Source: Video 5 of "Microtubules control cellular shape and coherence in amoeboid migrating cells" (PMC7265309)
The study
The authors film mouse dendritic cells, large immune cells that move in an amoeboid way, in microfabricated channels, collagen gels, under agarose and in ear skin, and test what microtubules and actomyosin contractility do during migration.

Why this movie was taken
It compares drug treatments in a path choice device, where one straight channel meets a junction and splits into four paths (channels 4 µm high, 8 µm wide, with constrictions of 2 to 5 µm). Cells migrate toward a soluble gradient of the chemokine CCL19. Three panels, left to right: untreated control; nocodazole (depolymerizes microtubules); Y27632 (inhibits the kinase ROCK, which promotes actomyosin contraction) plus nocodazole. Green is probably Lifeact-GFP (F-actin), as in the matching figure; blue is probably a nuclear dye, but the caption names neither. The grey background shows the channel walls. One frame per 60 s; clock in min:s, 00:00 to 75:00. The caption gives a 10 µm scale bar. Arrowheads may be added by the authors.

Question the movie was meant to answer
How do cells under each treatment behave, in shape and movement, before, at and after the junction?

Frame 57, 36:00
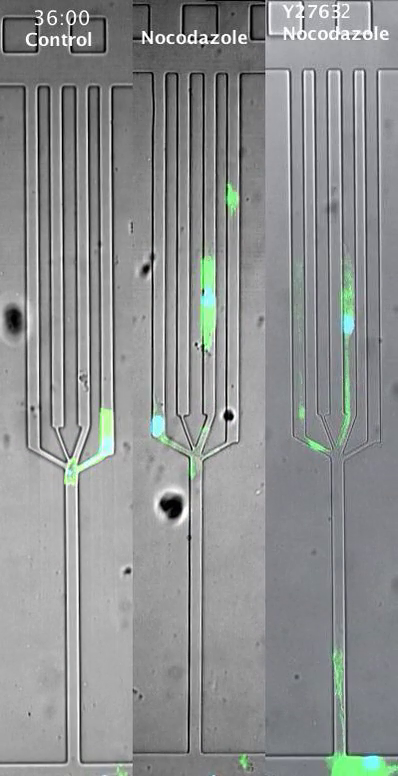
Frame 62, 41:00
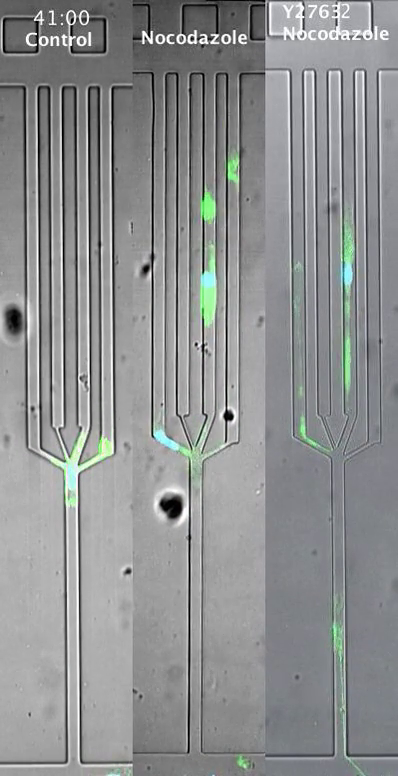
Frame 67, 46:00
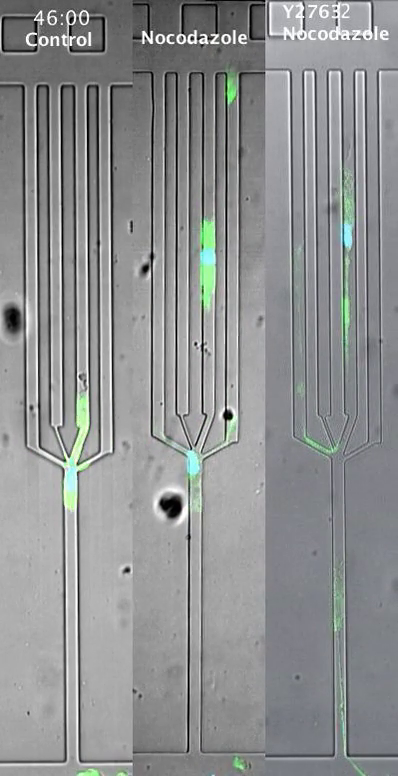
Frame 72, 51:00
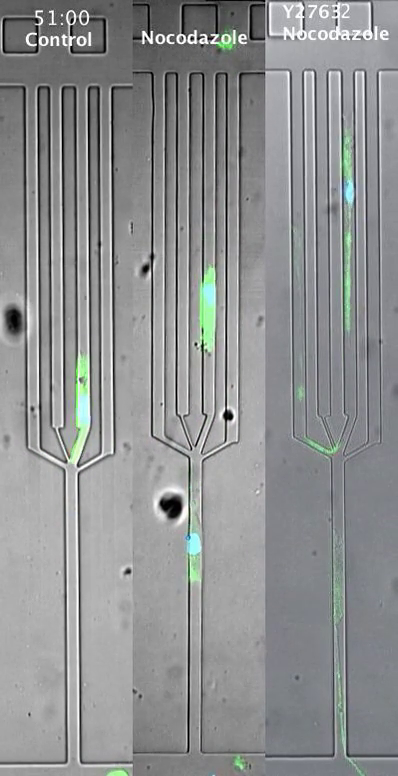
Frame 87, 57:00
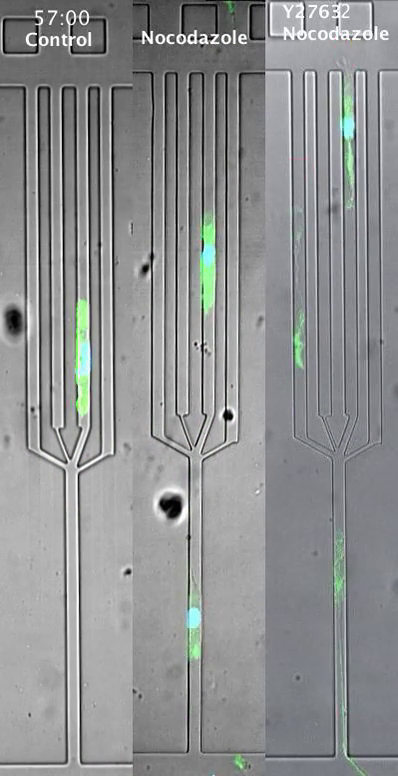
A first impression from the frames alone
The severed piece behaves as a bipolar fragment for about 18 min before one end wins. Seen: after separation at about 36 min, the F-actin-rich base spreads out of its inlet across the fork, away from the presumed source, while the opposite tip persists faintly up the outer path. At 54-55 min the base suddenly lets go and sweeps about 70 µm by 57 min. Only later does the whole piece migrate. Inference: the fragment may have built a second front at its cut end, so a delayed symmetry-breaking decision took place without a nucleus or microtubules. Passive spreading or sticking of a torn end could look the same. The notes describe the spring-back but not a competition between two ends.

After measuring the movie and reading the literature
Delayed snap of a stuck, nucleus-free cell arm
In one dendritic cell without working microtubules, a nucleus-free arm stayed hooked around a fork for about 18 minutes after it seemed to separate and then snapped free; the pictures fit a rear end that was stuck or still tied, and do not show that it grew a second front.

What cannot be tested comes first: this movie has no membrane, adhesion or protrusion marker, and there is one such piece. So a second front can be neither shown nor excluded.

A dendritic cell treated with nocodazole and Y27632 sends arms into several paths at the fork. Two survive: one with the nucleus in path 3, one without it in outer path 1. The reader saw the nucleus-free arm behave, after separation at 36 min, as a piece with two competing ends.

The events are largely there. An F-actin gap opens at 36-37 min. The base edge then moves about 6-10 um round the fork by 46 min, stays put, lets go at 54-55 min and sweeps about 66 um by 57 min. From 60 min the whole piece travels at about 12 um/min.

A competition is not seen. The far tip keeps creeping up the path, more slowly than before the gap. The base neither fills the fork nor enters the main channel. It is a narrow ribbon bent round the pillar tips into the mouth of the inlet the nuclear half had used. A live front with a held rear describes this without any delayed decision.

What held the rear is unknown. A thin strand to the nuclear half would fit: that half's tail moves steadily to 52 min, then jumps about 25 px per minute and goes wavy like a slack cord, and the authors mark rupture at 56 min and in the Fig. 3k panel after release. But the tail leads the base by two minutes. The strand is not resolved: at 50-54 min path 3 is within noise, empty path 2 reads higher in the inlet stretch, and bright-field changes in inlet 3 have a similar-sized counterpart in empty inlet 2. Plain sticking of a torn stump is about as likely, although a stump should shorten, not lengthen. An active second front (about 25%) is favoured by that lengthening and by F-actin moving into the end.

The held base is seen in 1 of 4 nucleus-free pieces: two in Video 9 (Lfc-/-) and one in the nocodazole panel move off, and one Video 9 piece later turns back. Those checks cover straight paths only, under other treatments.

The paper reports rupture into motile pieces and shows this cell in Fig. 3k without discussing the delay. Neutrophil tails that stretch and detach are known. What remains new is the timing and small extension in one cell.

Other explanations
1. Residual strand to the nuclear piece, true rupture near 53-55 min (about 35%, half of the passive reading). Near-coincident releases and slack favour it; two-minute lag and no resolved strand oppose it.
2. Adhesion or friction of a fully torn stump (about 35%). For: no resolved strand; Y27632 alone makes cells entangle (text and Fig. 3m). Against: an elastic stump should shorten toward its tip, but the edge moved 6-10 um the other way.
3. Active second front at the cut end (about 25%). For: the net extension, F-actin moving into that end at 40-50 min, and inlet 3 also leads up-gradient; one Video 9 nucleus-free piece later reverses. Against: narrow ribbon, no entry into the main channel, plateau from 46 min, other tip still advancing. Untested: no protrusion marker.
4. Display, drift or duplicate-frame artefact (about 5%). Drift is under 1 px apart from two failed registrations at 26 and 28 min, before the event; frozen frames removed. Video compression affects faint signals.

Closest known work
Nearest: PMC7265309 (source; opened, passages read, Figs. 3 and 6 viewed). Same cell, rupture into motile pieces, and Fig. 3k shows the hooked base; left as new is only the minute-by-minute delay, the 6-10 um base extension and the sudden release, n = 1. PMC7806483 (opened, passages read): neutrophil uropods elongated by adhesion detach as trails; same stretched tail letting go, but different cell, no drugs, and the left piece is a vesicle. PMC7500557 (not opened, abstract opening only): nucleus may be dispensable for polarization and 1D/2D migration. PMC4552846 (not opened, abstract opening only): anucleate Dictyostelium and leukocyte fragments bleb. PMC7265325, commentary on the source, could not be opened.

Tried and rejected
Same-minute recoil of both pieces as proof of a strand: not met, the nuclear tail leads by about two minutes. First automatic rear positions of the nuclear piece were contaminated by the base at the fork and were redone. Green and bright-field searches for a strand up path 3: not above empty-path or wall-edge noise at 50-54 min. Bright-field reach into inlet 3 as a release clock: dropped, empty inlet 2 falls in the same minute. Bright-field ribbon preceding the F-actin: dropped as a measured claim, since inlet 2 gives similar values. Drift as source of base movement: rejected. Seven literature searches for a two-ended leukocyte fragment found none, but they match titles and abstracts only.

